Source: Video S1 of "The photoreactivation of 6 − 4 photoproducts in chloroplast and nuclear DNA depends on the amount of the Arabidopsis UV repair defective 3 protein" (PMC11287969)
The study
The authors work with AtUVR3, an Arabidopsis photolyase, an enzyme that uses blue or UV-A light to repair one type of UV-induced DNA lesion (6-4 photoproducts). They make plants that express AtUVR3 fused to GFP under the 35S promoter, measure repair of these lesions, and examine where the fusion protein is found in cells.

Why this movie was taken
It is part of the description of AtUVR3-GFP localization in stably transformed plants. It shows guard cells of the lower epidermis of Arabidopsis line uvr3:AtUVR3GFP-6 (uvr3 mutant background). Single panel, confocal time series, 63x objective. Green is emission at 494-597 nm with 488 nm excitation, meant to report AtUVR3-GFP; the paper notes that chloroplasts give weak green autofluorescence even in wild-type plants. No other marker is shown. No UV treatment is mentioned for this movie. 50 frames over 1 min 38 s, so about 2 s apart; no clock is printed. Scale bar 5 µm.

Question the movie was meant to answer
Where in the guard cells is green fluorescence seen, and how does its distribution behave over time?

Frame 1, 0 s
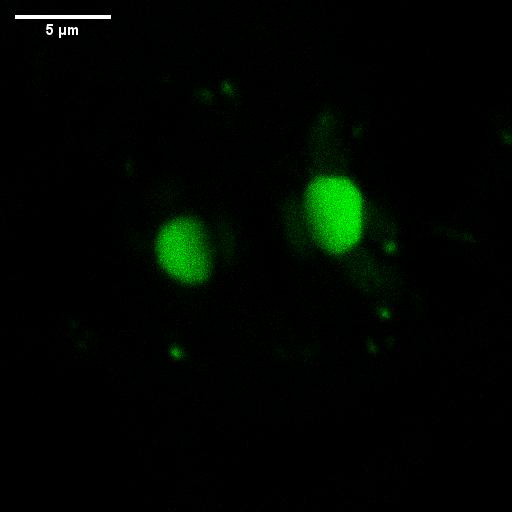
A pair of guard cells, which together open and close a stomatal pore, is holding most of its AtUVR3-GFP in two compact bodies about 3 µm wide and 3.5-4 µm long. These are almost certainly the nuclei, one per cell, although no DNA marker confirms it. That location suits the enzyme: a photolyase binds 6-4 photoproducts in DNA, and its flavin cofactor uses absorbed blue or UV-A light to drive repair. With no UV treatment mentioned, this looks like the resting distribution, so nuclear accumulation apparently does not need fresh damage. The 35S promoter may exaggerate the amounts. The fusion fills both nuclei fairly evenly, with no distinct foci or clear nucleolar gap; one nucleus is brighter, through either protein content or focal depth.

Faint, broad patches beside the nuclei are probably chloroplasts, whose weak autofluorescence needs no GFP. More puzzling are sharper dots, roughly 0.5-0.8 µm across, scattered outside the nuclei. They could be small organelles, cytoplasmic clusters of the fusion protein or autofluorescent bodies, and one channel cannot separate these. The time series will test whether the nuclear pool holds steady and whether the dots move, as cytoplasmic bodies carried by actin-myosin streaming do in other plant cells.

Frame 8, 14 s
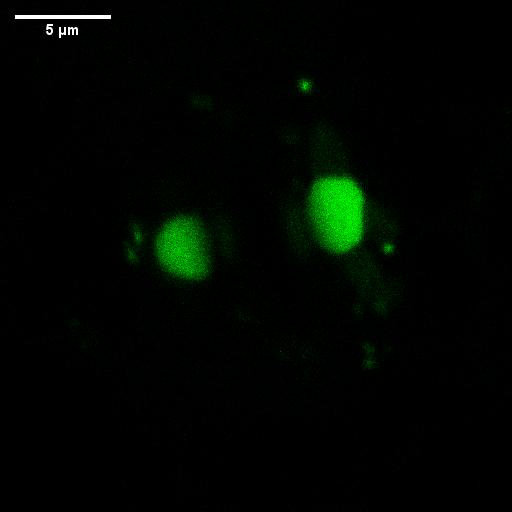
The small bodies outside the nuclei are travelling through the guard cell cytoplasm, while AtUVR3-GFP stays concentrated in the nuclei. One body below the dimmer nucleus creeps toward the partner cell, covering about 3 µm in 12 s, then nearly vanishes, probably by leaving the focal plane. From 8 s, what looks like a close pair passes around that nucleus on the side away from the partner cell, at roughly 0.6 µm/s if it is the same pair throughout.

Another body beside the brighter nucleus hardly moves, so the whole cell is not drifting sideways. Directed runs alongside a stationary neighbour suggest transport by myosin along actin, with some bodies tethered, rather than diffusion alone. Mitochondria, Golgi or peroxisomes would all fit, and movement cannot show whether they contain the fusion. The broad patches largely hold their places, as expected of chloroplasts.

The brighter nuclear pool is unchanged, but the dimmer one has already lost about a tenth of its signal; focus or bleaching could do this as easily as protein loss. None of the bodies visibly merges with a nucleus, so this traffic gives no evidence of nuclear import.

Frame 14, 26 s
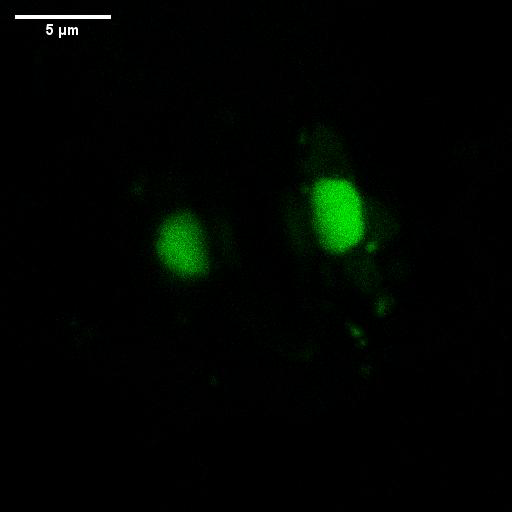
The small bodies keep moving in a stop-and-go way, and one that looked tethered does not stay put. The body beside the brighter nucleus holds its place until 20 s, dims and blurs at 22-24 s, and a similar body sits about 0.9 µm closer to the nuclear edge at 26 s. If it is the same one, its anchoring was temporary. The pair beside the dimmer nucleus also separates: one member advances while the other lags, the gap growing from about 1 to 2 µm by 18 s before both fade. They therefore look like independently moved organelles rather than one unit swept along by bulk flow.

Near the brighter nucleus, a faint body moves away along the adjacent probable chloroplast at about 0.4 µm/s while a neighbour stays behind. Such pauses and runs fit intermittent myosin-actin transport, though actin is not labelled.

Both nuclei remain filled with AtUVR3-GFP, with no visible exchange with these bodies. The dimmer nucleus keeps fading and its section narrows slightly, while its partner loses only about 4% of its signal in this interval. Losses this unequal suggest that the two nuclei lie differently in the focal plane, not just that both are bleaching.

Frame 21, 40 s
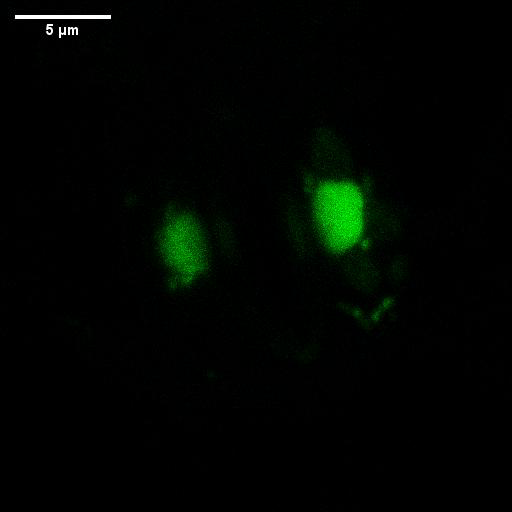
The mobile bodies are slowing and gathering in places, and some now look like rods rather than dots. Beyond the brighter nucleus, away from the pore, separate bodies shift between 26 and 32 s. By 36 s two narrow, slightly beaded structures, each about 1.5-1.7 µm long, meet in a V and hold that arrangement through 40 s. Elongated mitochondria would fit this better than round peroxisomes or Golgi stacks, but small bodies lined up along a cytoplasmic strand could look the same.

Other bodies settle against the nuclei. The one beside the brighter nucleus stays at its edge, while a neighbour stands out about 1 µm away at 36 s and is gone by 38 s. At 32-36 s a thin, faint process about 2 µm long trails from the dimmer nucleus toward the pore, probably a cytoplasmic strand or an elongated organelle. That nucleus then gains an irregular lower margin by 38-40 s, probably from bodies lying against or over it; a small focal shift could contribute.

No body is seen entering or leaving either nucleus, but the dimmer AtUVR3-GFP pool loses nearly a fifth of its signal here, against about 3% in its partner. Organelle crowding around a nucleus slipping out of focus explains this more simply than protein export, though one focal plane cannot exclude export.

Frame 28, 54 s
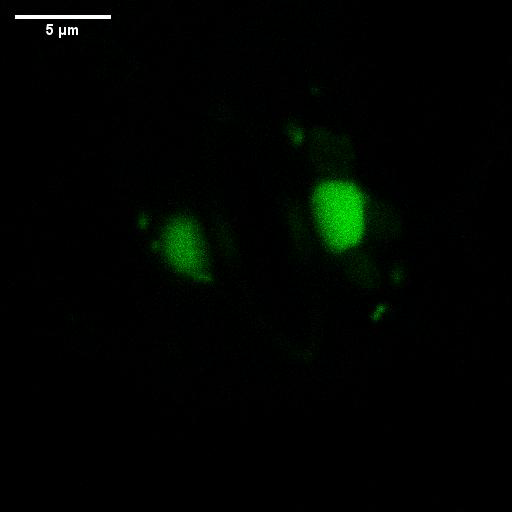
The organelle crowd around the nuclei is dispersing again, which supports crowding rather than AtUVR3-GFP leaving the nucleus. At the dimmer nucleus, the bodies along the ragged margin shift between 42 and 48 s, leaving a smoother edge with a thin point toward the partner cell from 50 s. That point is probably an elongated body pressed against the nucleus, though a small pulled-out nuclear tip would look similar. On its opposite side, two bodies appear clear of the nucleus by 54 s.

At the brighter nucleus, a body leaves the edge and passes along the probable chloroplast at about 0.2-0.4 µm/s until 50 s. A second body follows it at 50-52 s, and by 54 s a single brighter one sits slightly back toward the nucleus, so the leader may have reversed or the two may overlap. The long-parked body disappears after 50 s. The V breaks up by 44 s: one arm goes and the other stays, shortening from about 1.7 to 1.0 µm, perhaps by tilting out of focus. The arms were therefore probably separate bodies in temporary contact. Through all this, the main nuclear pools keep roughly the same brightness.

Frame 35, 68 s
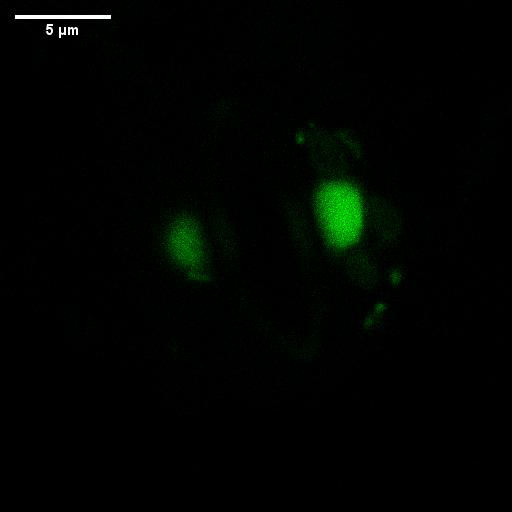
The small bodies show their fastest run yet while others keep an elongated shape, strengthening the case for actin-based transport of organelles such as mitochondria. A body beside the dimmer nucleus runs along that guard cell, away from the nucleus, covering nearly 5 µm between 54 and 60 s (about 1 µm/s at first, if it is one body), then fades and is gone by 64 s. Meanwhile the surviving arm of the V stays nearly in place and regains about 1.7 µm as a two-knobbed rod, so its earlier shortening was probably tilt.

From 60 s, a thin, curved body follows the outer edge of the probable chloroplast beside the brighter nucleus, its nucleus-facing end withdrawing by 68 s. A flexible mitochondrion would fit; a cytoplasmic strand is possible. The point on the dimmer nucleus now resolves into a rod about 1.2 µm long, making a nuclear tip less likely.

Both nuclei retain AtUVR3-GFP, but the dimmer pool resumes fading, by nearly a quarter, against about 5% in its partner. Over the same seconds a faint outline of the stomatal pore, probably wall or ledge autofluorescence, grows clearer. A structure sharpening while the nuclei fade points to a shifting focal plane rather than export.

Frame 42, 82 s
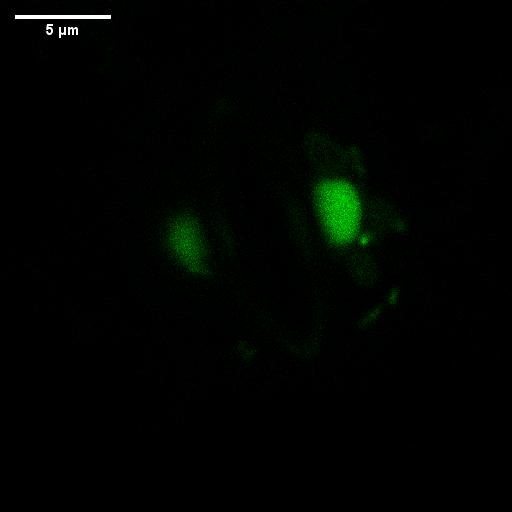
The small bodies go on shuttling between organelle surfaces, and one now seems to dock at a nucleus. Around 76 s a body lies on the edge of the probable chloroplast beside the brighter nucleus. By 78 s one sits about 1 µm closer, against the nuclear edge, where it brightens and stays through 82 s. If it is the same body, it moved at roughly 0.5 µm/s, then stopped, though a second faint body on that chloroplast leaves the match uncertain. It remains a distinct spot and does not visibly merge with the AtUVR3-GFP pool.

The curved body on the other probable chloroplast creeps away from the nucleus until 78 s. A similar one lies closer by 80-82 s, suggesting reversal or replacement. Farther out, the rod keeps its place while its neighbour lengthens and drifts about 1 µm, until they lie nearly end to end, still separated. This fits mitochondria, without showing fusion.

Both nuclear pools lose roughly a tenth of their brightness in this interval, while the pore outline goes on sharpening. Continued focal drift, with some bleaching, fits best. The dimmer nucleus's rod blends into a tapered end by 82 s, so a nuclear tip remains possible.

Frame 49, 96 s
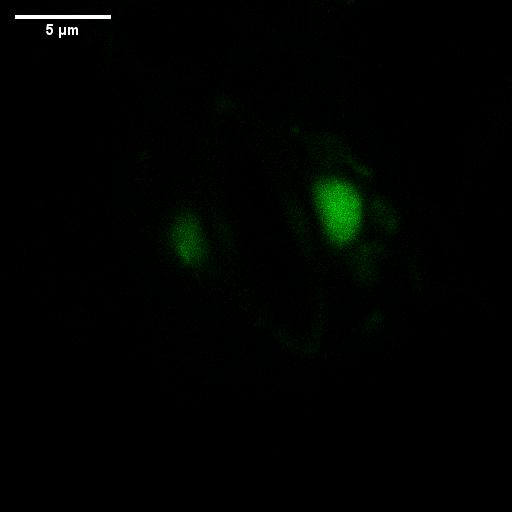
The body docked at the brighter nucleus lets go or leaves focus, so this contact looks like another pause, with no delivery of AtUVR3-GFP visible. It shifts slightly along the nuclear edge at 86 s, dims by 88 s and is gone by 92 s, without merging. A body on the adjacent probable chloroplast slides about 1 µm along its rim by 86-88 s, then also disappears. On the other probable chloroplast, an elongated body again lies obliquely along the outer edge by 96 s.

The dimmer nucleus loses its pointed end by 92 s and has a rounder lower margin, which again favours an overlying mobile organelle over a stable nuclear tip. Farther out, one rod vanishes after 88 s, while the other shortens and fades nearly in place, probably by tilting or leaving focus.

The brighter nuclear pool loses about another tenth of its signal and the dimmer one nearly a quarter, ending near a third of its starting brightness. Bleaching alone should dim both alike, so the extra loss more likely reflects a nucleus sliding out of the focal plane, which also suits the now clear pore outline. Export remains possible but unsupported. Nuclear enrichment thus persists beside mobile cytoplasmic bodies, whose identity and AtUVR3-GFP content remain unresolved.

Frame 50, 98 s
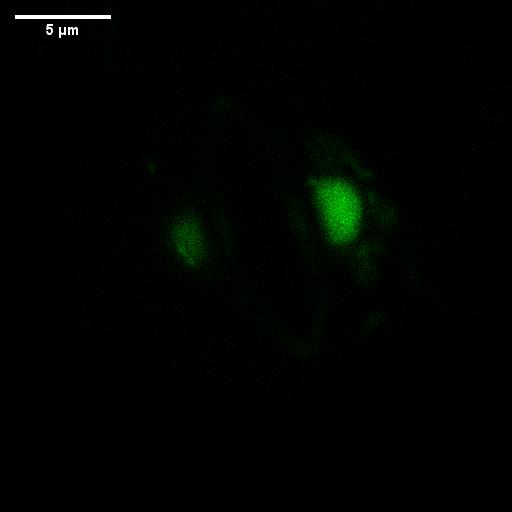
The small bodies are still arriving at and moving around the nuclei as the movie ends, while both nuclei remain the main sites of AtUVR3-GFP. The brighter nucleus gains a small point at its pore-facing corner within one 2 s step. A body landing there is more likely than the nucleus deforming. The dot seen about 2.7 µm away at 96 s is gone and could be the arrival, but that would need about 1.4 µm/s, faster than any earlier run, so the match is uncertain.

In the other cell, a faint body shifts about 0.8 µm toward the dimmer nucleus, if it is the same one. A thin oblique streak near that nucleus's lower margin fits a rod-shaped organelle lying over or against it.

Over 98 s, AtUVR3-GFP stays concentrated in both presumed nuclei without visible exchange with this traffic, although the recorded signal falls to about three quarters in one and a third in the other. Focal drift is the likeliest main cause; the movie cannot tell whether slow import and export also run underneath. Photobleaching or photoactivation would be needed for that, and organelle markers and a GFP-free control to identify the bodies.

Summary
Both guard cells keep most of their AtUVR3-GFP in one compact compartment, almost certainly the nucleus, where a photolyase could scan DNA for 6-4 photoproducts. This enrichment persists from 0 to 98 s without reported UV treatment, but the signal is not steady. Core brightness falls to about 73% in the brighter nucleus and 32% in the dimmer one, whose width at half its peak shrinks from about 2.3 to 1.6 µm. Equal bleaching cannot explain such unequal losses. The outline of the pore sharpens from about 60 s, so focal drift is the likeliest main cause, with some bleaching possible. No matching rise appears in the cytoplasm, although dilute protein there could be missed.

Around the nuclei, small bodies pause, run and disappear. Two rods meet in a V at 36-42 s and part by 44 s; one body makes an apparent 5 µm run at 54-60 s. Another pauses against the brighter nucleus at 78-82 s and is gone by 92 s. Their independent paths and speeds, up to about 1 µm/s, suggest actin-myosin transport; in Arabidopsis leaf epidermis, loss of three myosin XI motors slows peroxisomes from 1.17 to 0.22 µm/s (PMC13012880). Broad patches, probably chloroplasts, stay near the nuclei. None of the bodies visibly delivers protein to a nucleus.

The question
Green fluorescence is strongest in the two presumed nuclei throughout, weaker in small dots and rods, and fainter still in broad, probable chloroplasts. The thin patches on the pore side may instead be pore wall, since they line up with its faint outline. The nuclear pattern persists while fading (compare 0, 54 and 98 s). The small bodies rearrange within seconds: paired spots at 26 s, a V of rods at 36 s, two nearly end-to-end rods and a nucleus-associated spot at 82 s.

The movie answers the question partly. Strong nuclear enrichment and mobile extranuclear signal are clear. Whether AtUVR3-GFP is in the chloroplasts or mobile bodies is not, because there is one channel, no organelle marker and no GFP-free control. Persistent enrichment also cannot exclude balanced nuclear import and export.

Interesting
1. Some mobile bodies are rod-shaped from 36 s onward, which fits mitochondria. Earlier work reported AtUVR3 in nuclei, chloroplasts and mitochondria (reviewed in PMC7694213), so they could carry the fusion and might repair mitochondrial DNA. Confidence is moderate for mitochondria; this movie alone does not show that the fusion is inside. Speed cannot decide, because mitochondria, peroxisomes and Golgi overlap in leaf epidermis (PMC13012880). MitoTracker or a mitochondrial marker, with wild-type controls, would test this; actin or myosin inhibitors would test the transport.

2. Bodies repeatedly pause beside nuclei and chloroplasts. Pausing is well supported, but tethering is speculative, since crowding or optical overlap could produce it. Fast z-stacks with nuclear-envelope and organelle markers could measure contact times against chance.

3. AtUVR3-GFP fills the nuclei without a clear nucleolar gap, and the weaker nucleus loses far more signal. The fill could mean nucleolar access or a nucleolus outside the section; the loss could conceivably include export. Confidence in either biological reading is low. A nucleolar marker, a co-expressed histone reference, z-stacks and varied laser dose would separate these possibilities; nuclear FRAP would measure exchange.

